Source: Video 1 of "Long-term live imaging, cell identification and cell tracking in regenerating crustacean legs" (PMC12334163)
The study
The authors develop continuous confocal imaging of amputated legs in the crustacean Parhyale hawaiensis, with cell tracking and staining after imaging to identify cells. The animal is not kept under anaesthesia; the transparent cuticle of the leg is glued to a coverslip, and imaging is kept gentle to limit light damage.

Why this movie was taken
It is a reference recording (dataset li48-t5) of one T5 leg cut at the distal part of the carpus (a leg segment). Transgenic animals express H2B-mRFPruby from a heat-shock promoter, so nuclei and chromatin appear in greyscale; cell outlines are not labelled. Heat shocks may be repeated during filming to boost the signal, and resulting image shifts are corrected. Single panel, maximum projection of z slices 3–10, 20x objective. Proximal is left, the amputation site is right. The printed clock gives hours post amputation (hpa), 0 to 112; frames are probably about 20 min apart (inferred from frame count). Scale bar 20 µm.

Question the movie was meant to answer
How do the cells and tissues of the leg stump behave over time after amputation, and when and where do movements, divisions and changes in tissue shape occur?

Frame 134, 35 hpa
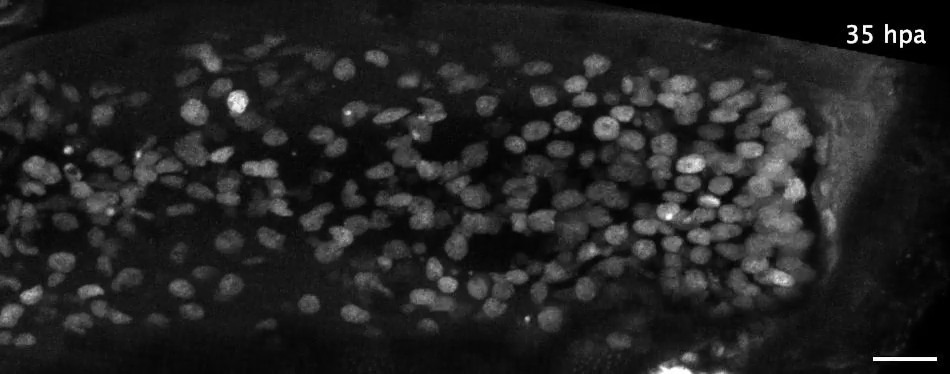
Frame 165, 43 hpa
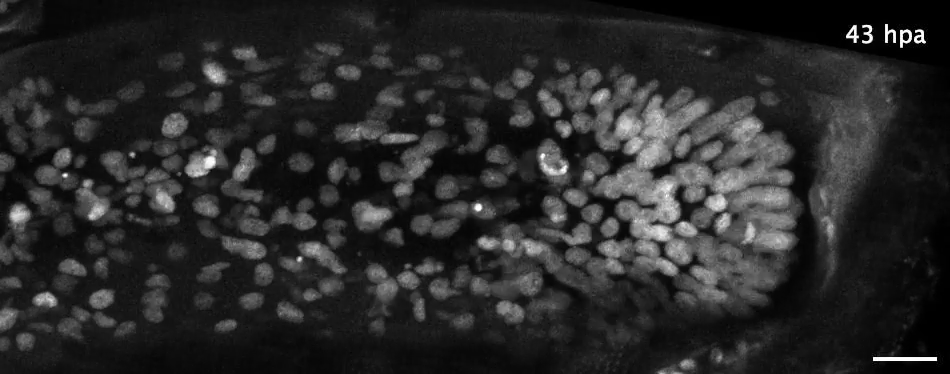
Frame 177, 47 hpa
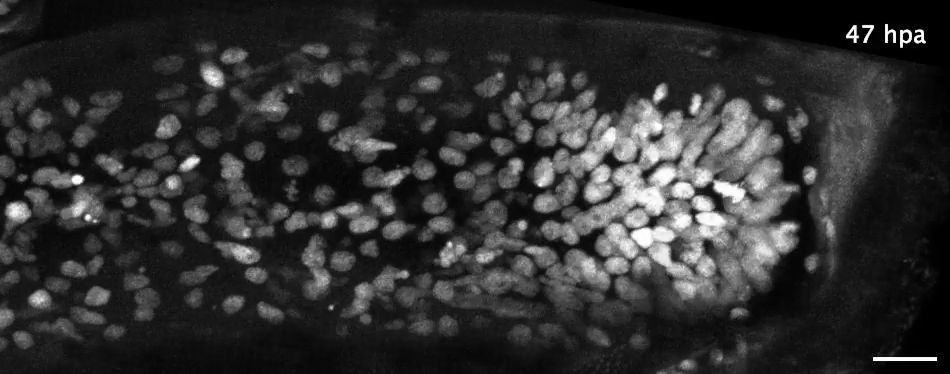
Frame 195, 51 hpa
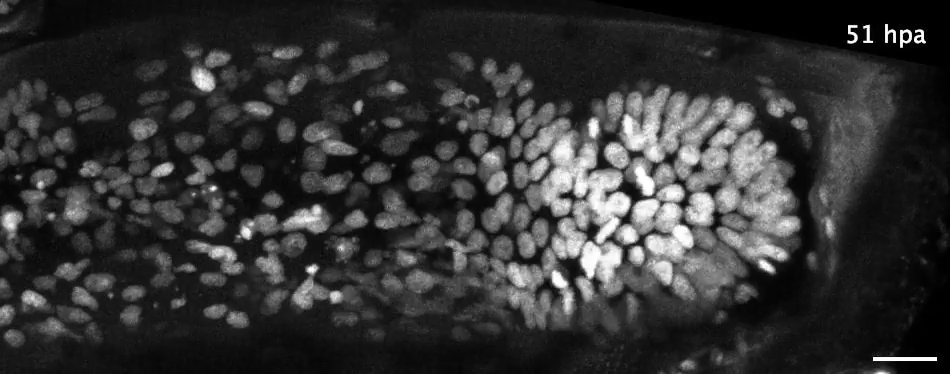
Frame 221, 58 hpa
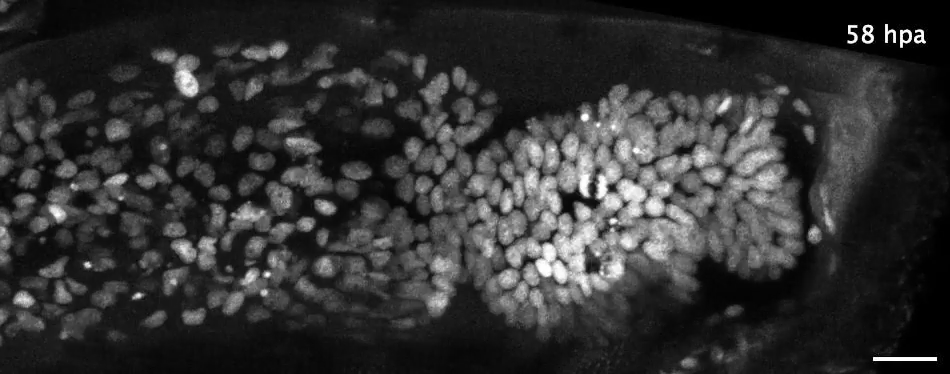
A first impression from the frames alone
Tissue starts withdrawing before the division burst. Seen (notes): distal flow ends near 36 hpa and proximal movement begins by about 40 hpa, while frequent mitoses start at about 43 hpa. Withdrawal later continues for more than 40 h. Inference: growth of the bud is unlikely to start the pull. Epidermal contraction, release from the cuticle, muscle pull or haemolymph pressure could. Proximal withdrawal is known from other Parhyale legs; its cause and its order relative to proliferation here are the open points.

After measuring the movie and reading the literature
Leg stump pulls back before cell divisions surge
In one regrowing crustacean leg most tracked stump cells were already sliding back towards the body (54 of 73) before the first certain cell division was seen in the new tip; a second leg shows the two events almost together, and the authors already describe the sequence.

Two limits first. No test of cause is possible with one nuclear channel, and divisions outside the projected slices cannot be counted. The repeat in the second leg is weak.

During the first day and a half after amputation, epidermal nuclei of the Parhyale stump drift towards the wound. The reader claimed that this drift reverses before divisions become frequent in the distal cap. In video 1 the pixels support it. After removing duplicates and checking that scab and cuticle are static, distal flow fades at about 33-36 h. At 38-40 h, 54 of 73 tracked nuclei move proximally and 8 distally. Block matching agrees. The first certain metaphase plate in the cap is at 40.7 h, and figures appear in most frames from 43.3 h. The lead is about 4-6 h over frequent division and 2-4 h over the first certain one. The onset is gradual: slow proximal motion exists in part of the carpus at 32-34 h, motion beside the cap is clear only at 40 h, and the most proximal part follows after divisions begin.

In video 2, 54 of 73 nuclei at x 250-800 move proximally at 80-82 h, with a mixed picture at 78-80 h. A likely plate is at 78.7 h and divisions are frequent from about 82 h. Only the tip turns clearly earlier, at about 72 h. The lead is therefore 0-3 h, and a slow unexplained drift at 62 h complicates it.

Can growth start the pull by pushing? Probably not in video 1: the tip itself retreats and part of the scab gap widens from about 3 to 10 um before frequent mitosis, although lower parts of the gap barely widen. But mitosis ends a cell cycle begun hours before, and the cap turns columnar at 36-41 h, so a shared trigger is as likely as a separate pull. Contraction, recoil after cuticle release, muscle and pressure are untested.

The source paper gives detachment at 31 h, retraction at 40-85 h and many divisions after 43 h for this movie; its division plot shows the sibling leg rising at about 1.7 days. Alwes 2016 already describes retraction that makes space for growth. New here are only velocities and a measured lead, firm in one leg. A proper test needs 3D tracks in more legs, an S-phase reporter, and separate blocks of division and contractility.

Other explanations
Probabilities are separate judgements, not a sum.
Common upstream trigger for cell-cycle entry and withdrawal: about 55%, compatible with the main explanation. The paper says detachment often coincides with onset of proliferation, rearrangement and apoptosis.
Division or growth pushes the stump from the start: about 12%. Against: video 1 order and a retreating tip. For: near coincidence in video 2, motion beside the cap clear only at 40 h, and later acceleration.
Active epidermal contraction, recoil after cuticle release, muscle or haemolymph pressure: not separable with nuclei alone. More than 40 h at 1-3 um/h argues against a brief muscle twitch (inference).
Projection effect (nuclei leaving or entering slices): about 10% for onset timing; tracked nuclei also reverse.
Stage or registration drift: about 1%.

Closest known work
PMC12334163, opened: same movie; gives retraction from 40 hpa and many divisions after 43 hpa, but does not compare them or measure velocity. PMC5079749 (Alwes 2016), opened in part: same leg system; epidermis detaches and non-proliferating proximal parts retract slowly, making space (Fig 7C); limited movement toward the wound or none before proliferation, extensive movement concurrent with it (Fig 5). It gives no lead time. Left as new: measured velocities and the lead in video 1. PMC11412016 and PMC12687331: search hits only, not opened.

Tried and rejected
Dropped after checking: a distal-first wave. Windowed tracks give similar onset across bins in video 1 (36-40 h); in video 2 only the tip is earlier.
Hinge fits: video 1 values of 30-34 h lie partly at the search bound and mark slowing of distal flow. The video 2 value of 75.3 h at x 550-800 is not borne out by nuclei (8-9 of 17-19 proximal, 7-9 distal, at 74-78 h). Maximum net displacement is 32.7-38.3 h in video 1. In video 2 it is 62-63 h for x 250-550, because slow proximal drift (x 550-800: 28 of 48 nuclei, 8 distal, at 62-64 h) occurs before detachment; cause unknown.
Long tracks are few; their reversal medians (31-35 h) are affected by truncation.
Automatic mitosis detectors rejected: at most 4 of 6 known figures, many false hits. Frame-to-frame scab correlation corrupted by debris. Gap widths before about 70 h in video 2 are unreliable.

